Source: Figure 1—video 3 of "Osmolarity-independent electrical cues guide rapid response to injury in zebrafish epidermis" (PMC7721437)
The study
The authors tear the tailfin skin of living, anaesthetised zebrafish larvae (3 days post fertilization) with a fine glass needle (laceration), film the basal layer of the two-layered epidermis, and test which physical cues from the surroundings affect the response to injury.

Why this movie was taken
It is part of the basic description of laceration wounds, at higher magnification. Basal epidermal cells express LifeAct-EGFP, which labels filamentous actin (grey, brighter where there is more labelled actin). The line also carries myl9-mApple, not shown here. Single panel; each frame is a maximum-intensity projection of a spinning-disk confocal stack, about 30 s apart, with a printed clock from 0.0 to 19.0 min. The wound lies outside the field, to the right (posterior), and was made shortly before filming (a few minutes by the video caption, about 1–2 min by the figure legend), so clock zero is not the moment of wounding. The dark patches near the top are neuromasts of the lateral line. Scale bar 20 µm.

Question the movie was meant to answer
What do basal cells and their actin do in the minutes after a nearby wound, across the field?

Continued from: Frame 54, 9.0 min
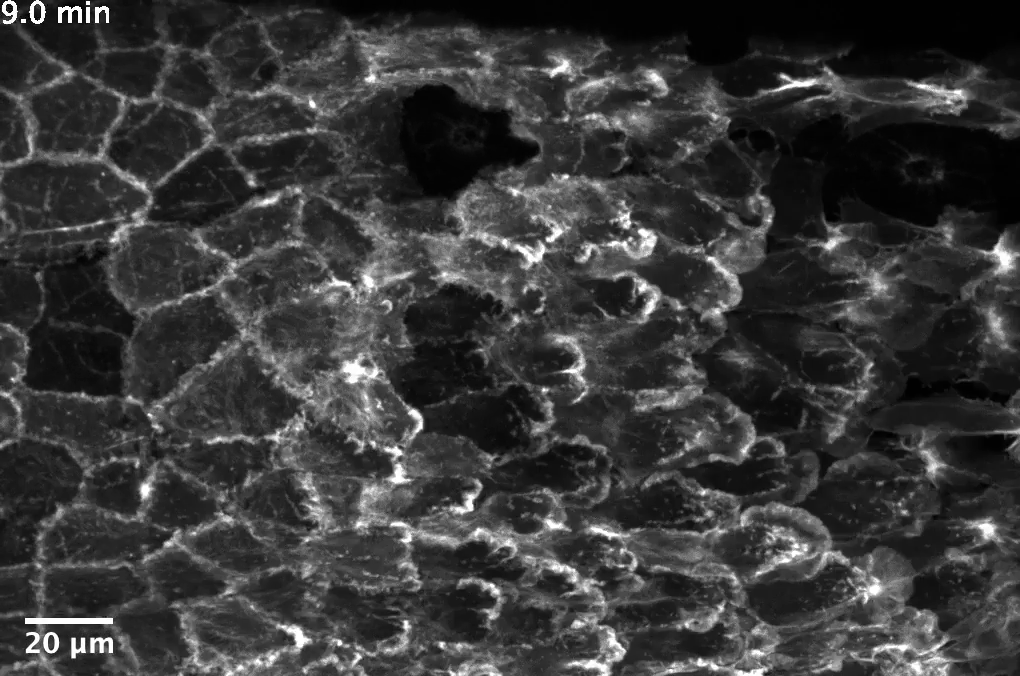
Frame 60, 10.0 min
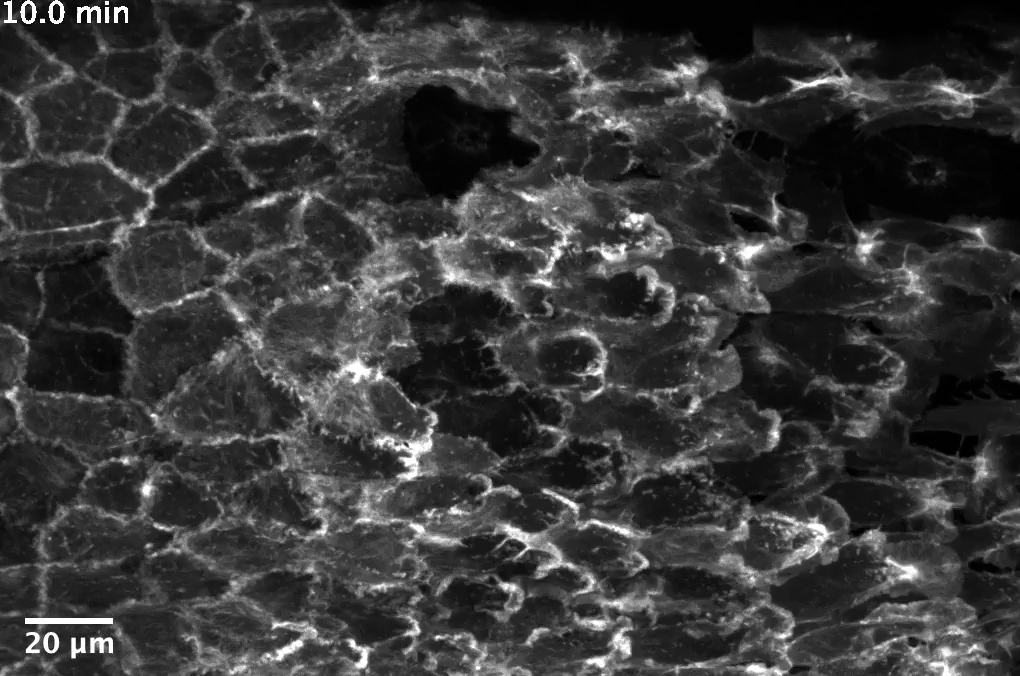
The basal cells now crawl almost independently of tissue stretch. The posterior neuromast shifts less than 1 µm, down from about 4 µm/min earlier, yet the ventral cell with the smooth fan still gains about 11 µm, its F-actin focus following by about 7 µm. The passive yielding to the tear may be nearly spent here, although neuromasts could also be anchored.

The neighbouring lobed cell takes up the same architecture: its scattered actin clumps gather into an arrowhead behind a smooth rim that gains only about 4 µm, as rearward flow plus contraction would produce.

Near the tear, the long dim cell pulls its rear another 12 µm or so. Dark spaces widen around it, some crossed by fine threads, which favours real gaps with retraction fibres over very dim cells. A smaller cleft opens farther forward, so crawling may be outpacing cohesion.

Mid-field fronts advance about 5 µm, and one ragged margin becomes a smooth lobe. The most anterior cells hold position.

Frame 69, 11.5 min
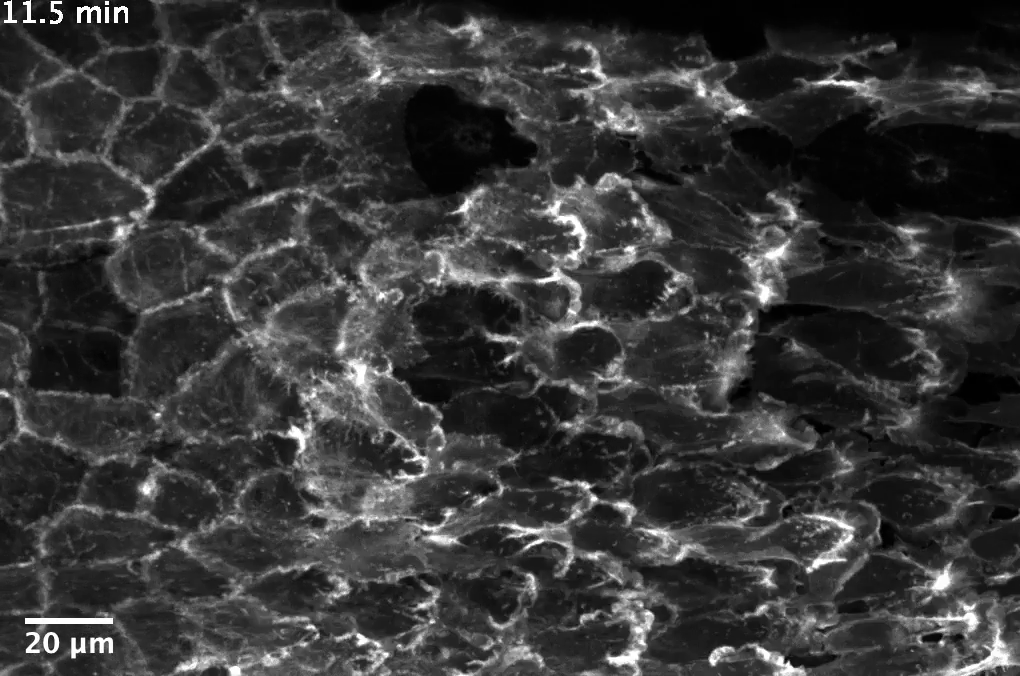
The leading basal cells have begun to slow, and they do so at different rates. Typical wound-side movement falls from about 6 to 3.5 µm/min; the posterior neuromast moves less than 1 µm in 90 s, extending its near-halt, so the fall reflects weaker crawling rather than lost stretch. A dim cell ventral to the neuromast still carries its smooth front and the arc of F-actin behind it roughly 8 µm. The cell following it gains only about 3 µm, all in the first 30 s, then stalls: its rounded lobe flattens into a straight, bright F-actin band, probably as protrusion stops and older network folds or contracts. Dark clefts open between the two, suggesting that mismatched speeds pull neighbours apart.

Full stalling is local. The next cell ventrally turns its compact crescent into a fan and then a tapered front about 9 µm farther on, with diffuse actin behind. The arrowhead cell keeps its architecture, its rim gaining about 8 µm.

Mid-field fronts advance about 4–6 µm, no slower than some wound-side cells. At the polygonal region's edge, a border becomes bright and jagged, so recruitment still creeps forward; the most anterior cells stay put.

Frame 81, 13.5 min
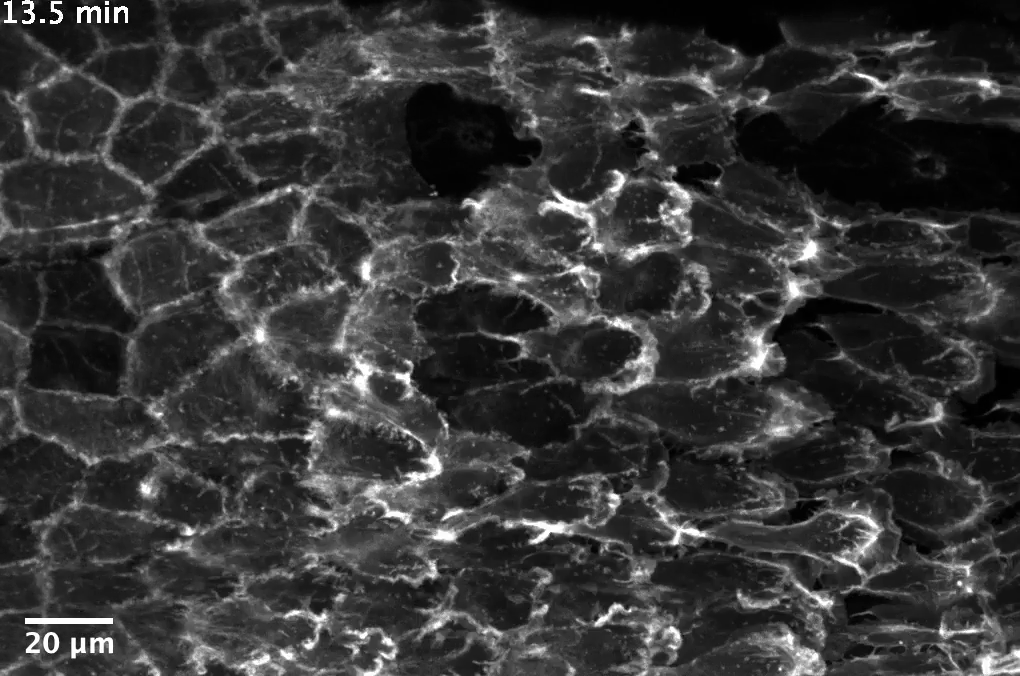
The leading basal cells slow further while those behind keep coming. The dim cell ventral to the posterior neuromast gains only about 7 µm in these 2 minutes, against roughly 8 µm in the previous 90 s, and the arrowhead cell's rim about 4 µm; typical wound-side movement drops below 2 µm/min. Both cells keep a rim ahead of gathered F-actin, so polarity outlasts speed; a weaker wound cue, crowding ahead or weaker grip could each explain this.

The stalled follower restarts: its straight F-actin band condenses into a bright focus with a small ruffled lobe beyond it, about 6 µm nearer the tear. Its stall was therefore a pause, probably a cycle of folding, contraction and renewed protrusion. The cleft ahead stays open because the dim cell's tapered rear withdraws similarly.

Mid-field fronts gain about 4–7 µm, now matching the leaders, and several thicken into ruffled crescents. Near the polygonal region, a vertex brightens where straight borders meet, perhaps under tension. The posterior neuromast and most anterior cells barely move.

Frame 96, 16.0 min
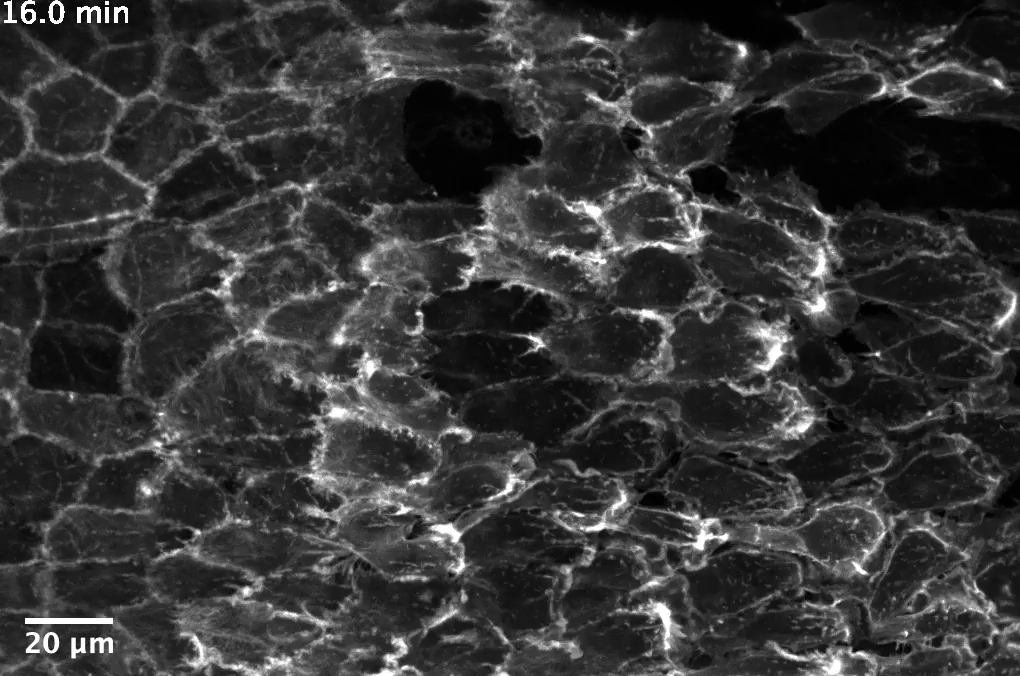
The sheet is settling: the leading basal cells have nearly stopped, and some give back ground. The arrowhead cell loses its smooth rim, its edge slips back about 3 µm, and its gathered actin disperses as the body rounds. Just anterior, another cell's thin fan withdraws 4–5 µm, mostly between 14.5 and 15 min, leaving a dense, ruffled F-actin band. Protrusion is probably losing to contraction or poor grip. The once-stalled follower and the dim cell ahead gain only 3–4 µm.

Not all protrusion has ended: a thin, rounded lobe spreads into the cleft beside the follower, and a dim cell fills space nearby. Cells may be restoring contact, although other small gaps persist or widen.

The posterior neuromast slips forward about 1.5 µm, so the tissue has stopped lengthening and may be recoiling slightly. Mid-field fronts still gain about 3–6 µm, and borders beside the polygonal region grow spiky. The vertex that brightened there earlier dims, so sustained tension is not supported.

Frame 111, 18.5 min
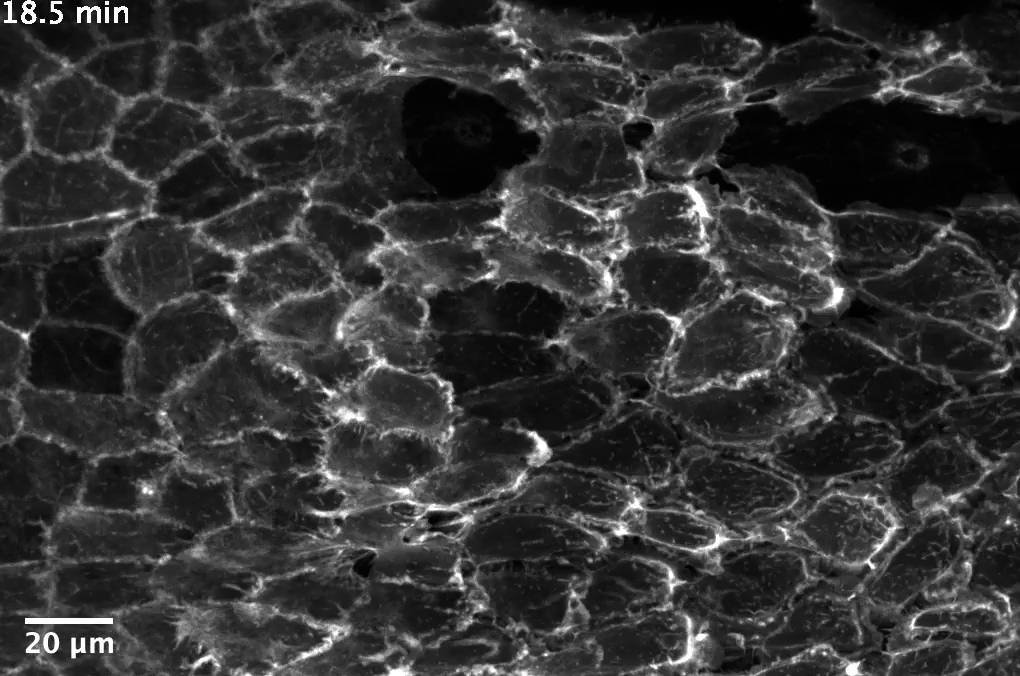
The basal sheet is settling back into contact-bounded cells behind the leaders, while crawling persists farther forward. Several cells ventral to the posterior neuromast lose dense, ruffled F-actin fronts and regain thinner, more continuous outlines; one bright band disperses into a nearly even rim. Arp2/3-driven assembly has probably fallen, with actin returning to the cortex, though restored outlines do not prove that junctions have resealed.

The shutdown is uneven. One mid-field cell turns a curled ruffle into a compact, bright front and advances it steadily by about 18 µm in 2.5 minutes, outpacing the leaders. Delayed activation or freed space could explain this better than a cue fading everywhere at once.

Cells also close a ventral cleft by about 18 min, supporting recovery of contact, but a gap opens farther forward and another beside the anterior neuromast enlarges, so closure is local. The posterior neuromast slips forward another 2–3 µm, strengthening the case for slight recoil, while the anterior neuromast and most anterior cells stay put.

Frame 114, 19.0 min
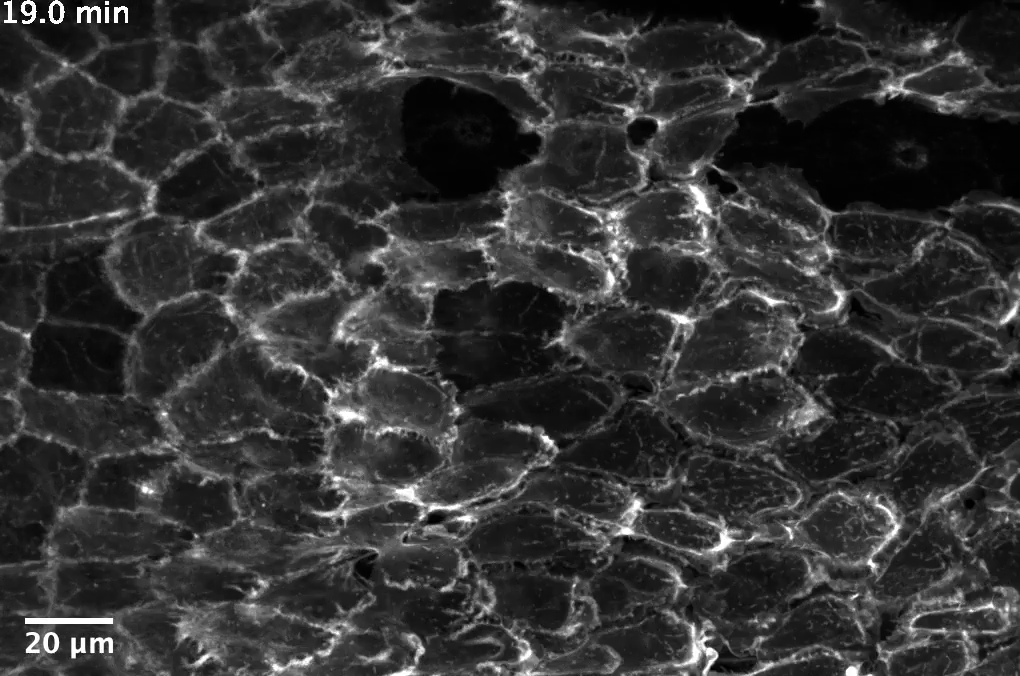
The basal sheet keeps settling, and its most active mid-field crawler now hesitates. After averaging about 3.5 µm per 30 s, this cell gains only about 1–2 µm, and its compact F-actin front loosens into a thinner, scalloped ruffle, probably as assembly slackens or the edge loses grip. One interval cannot separate a pause like the follower's from a true stop. Leaders below the posterior neuromast mostly hold position, and another of their bright fronts thins to a narrow crescent. A few ventral cells still carry hooked ruffles and push slightly.

Neither neuromast visibly moves, so any recoil has paused. Several small gaps remain, so contact is not fully restored. The most anterior cells end as they began, polygonal and in place.

Over 19 minutes, actin-driven crawling spread forward from the wound side and then mostly faded in the same order, with local exceptions. That fits a graded, transient cue, but this movie cannot say which one.

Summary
Basal epidermal cells form a joined sheet that can quickly turn junctional actin toward crawling when the barrier tears. At 0.0 min the response had already begun: most cells were polygonal, but those nearest the wound carried dense F-actin on wound-facing sides. By 2–3 min these bands were spreading into lamellipodia, probably Arp2/3-driven. By 7 min leading cells had smooth fans with F-actin gathered behind, and the fastest advanced 10–14 µm/min. The tissue also stretched: the posterior neuromast moved up to about 4 µm/min, nearly halting by 10 min. Cells farther forward followed the same sequence minutes later. From about 8–9 min gaps opened between cells moving at different speeds; they were largest near 14 min. Leaders slowed from about 10–11 min, were nearly stopped by 14–16 min, and some retracted. By 19 min most wound-side cells had thin, continuous outlines, with local ruffles and gaps remaining. The most anterior cells stayed polygonal, displaced only about 6–7 µm overall, but their borders gained a modest amount of F-actin in the first minutes and lost it again by about 10 min, bleaching contributing to the later loss.

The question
The movie answers the descriptive question clearly within this field. Basal cells polarize F-actin toward the wound, extend lamellipodia, crawl, then largely stop. Comparing 0.0, 3.0 and 7.0 min shows activation spreading forward; 11.5 min shows slowing and separation; 16 and 19.0 min show shutdown. Advance beyond the neighbouring neuromast separates active crawling from tissue stretch, though imperfectly, since stretch may vary locally. The movie only partly covers the onset, because filming began after wounding, and it omits the wound margin and closure. It cannot identify the cue: osmotic, electrical, mechanical and chemical signals all remain possible without perturbation. Elsewhere, isotonic media suppress closure of zebrafish wounds, NaCl most strongly [PMC12916771]. In the study's companion movie, a larva in isotonic NaCl kept polygonal cells with bright actin mainly along the cuts, whereas larvae in isotonic choline chloride or sodium gluconate still showed widespread polarized actin, so dilution is unlikely to be the only cue. The present movie shows one fish.

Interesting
1. The forward limit of ruffled cells moves roughly 40 µm between 3 and 7 min, but perhaps 20–25 µm between 7 and 11.5 min. Movement reaches half its peak at about 2 min nearest the wound and nearly 5 min about 80 µm farther forward, where its peak is only a third as fast. Yet anterior borders gain F-actin within the first minute. A weak early signal may therefore cover the field, with crawling following a diffusing or decaying cue, or a cell-to-cell relay. The spread is clear, the slowing only moderately so. Track activation in several fish, with calcium reporters and altered bath composition.

2. Several fronts change from dense ruffles to smooth fans with a converging F-actin focus behind, which may gather older network by rearward flow and contraction. The sequence is clear, the mechanism uncertain. Examine myl9-mApple in the same cells, track actin flow, and inhibit myosin or Arp2/3.

3. The posterior neuromast slips forward about 4 µm between 13.5 and 18.5 min while some mid-field cells still crawl. Stored elastic tension may recoil as leader traction falls; fish drift seems less likely because anterior tissue stays put. Confidence is moderate. Test with laser cuts at successive times and a basement-membrane marker.

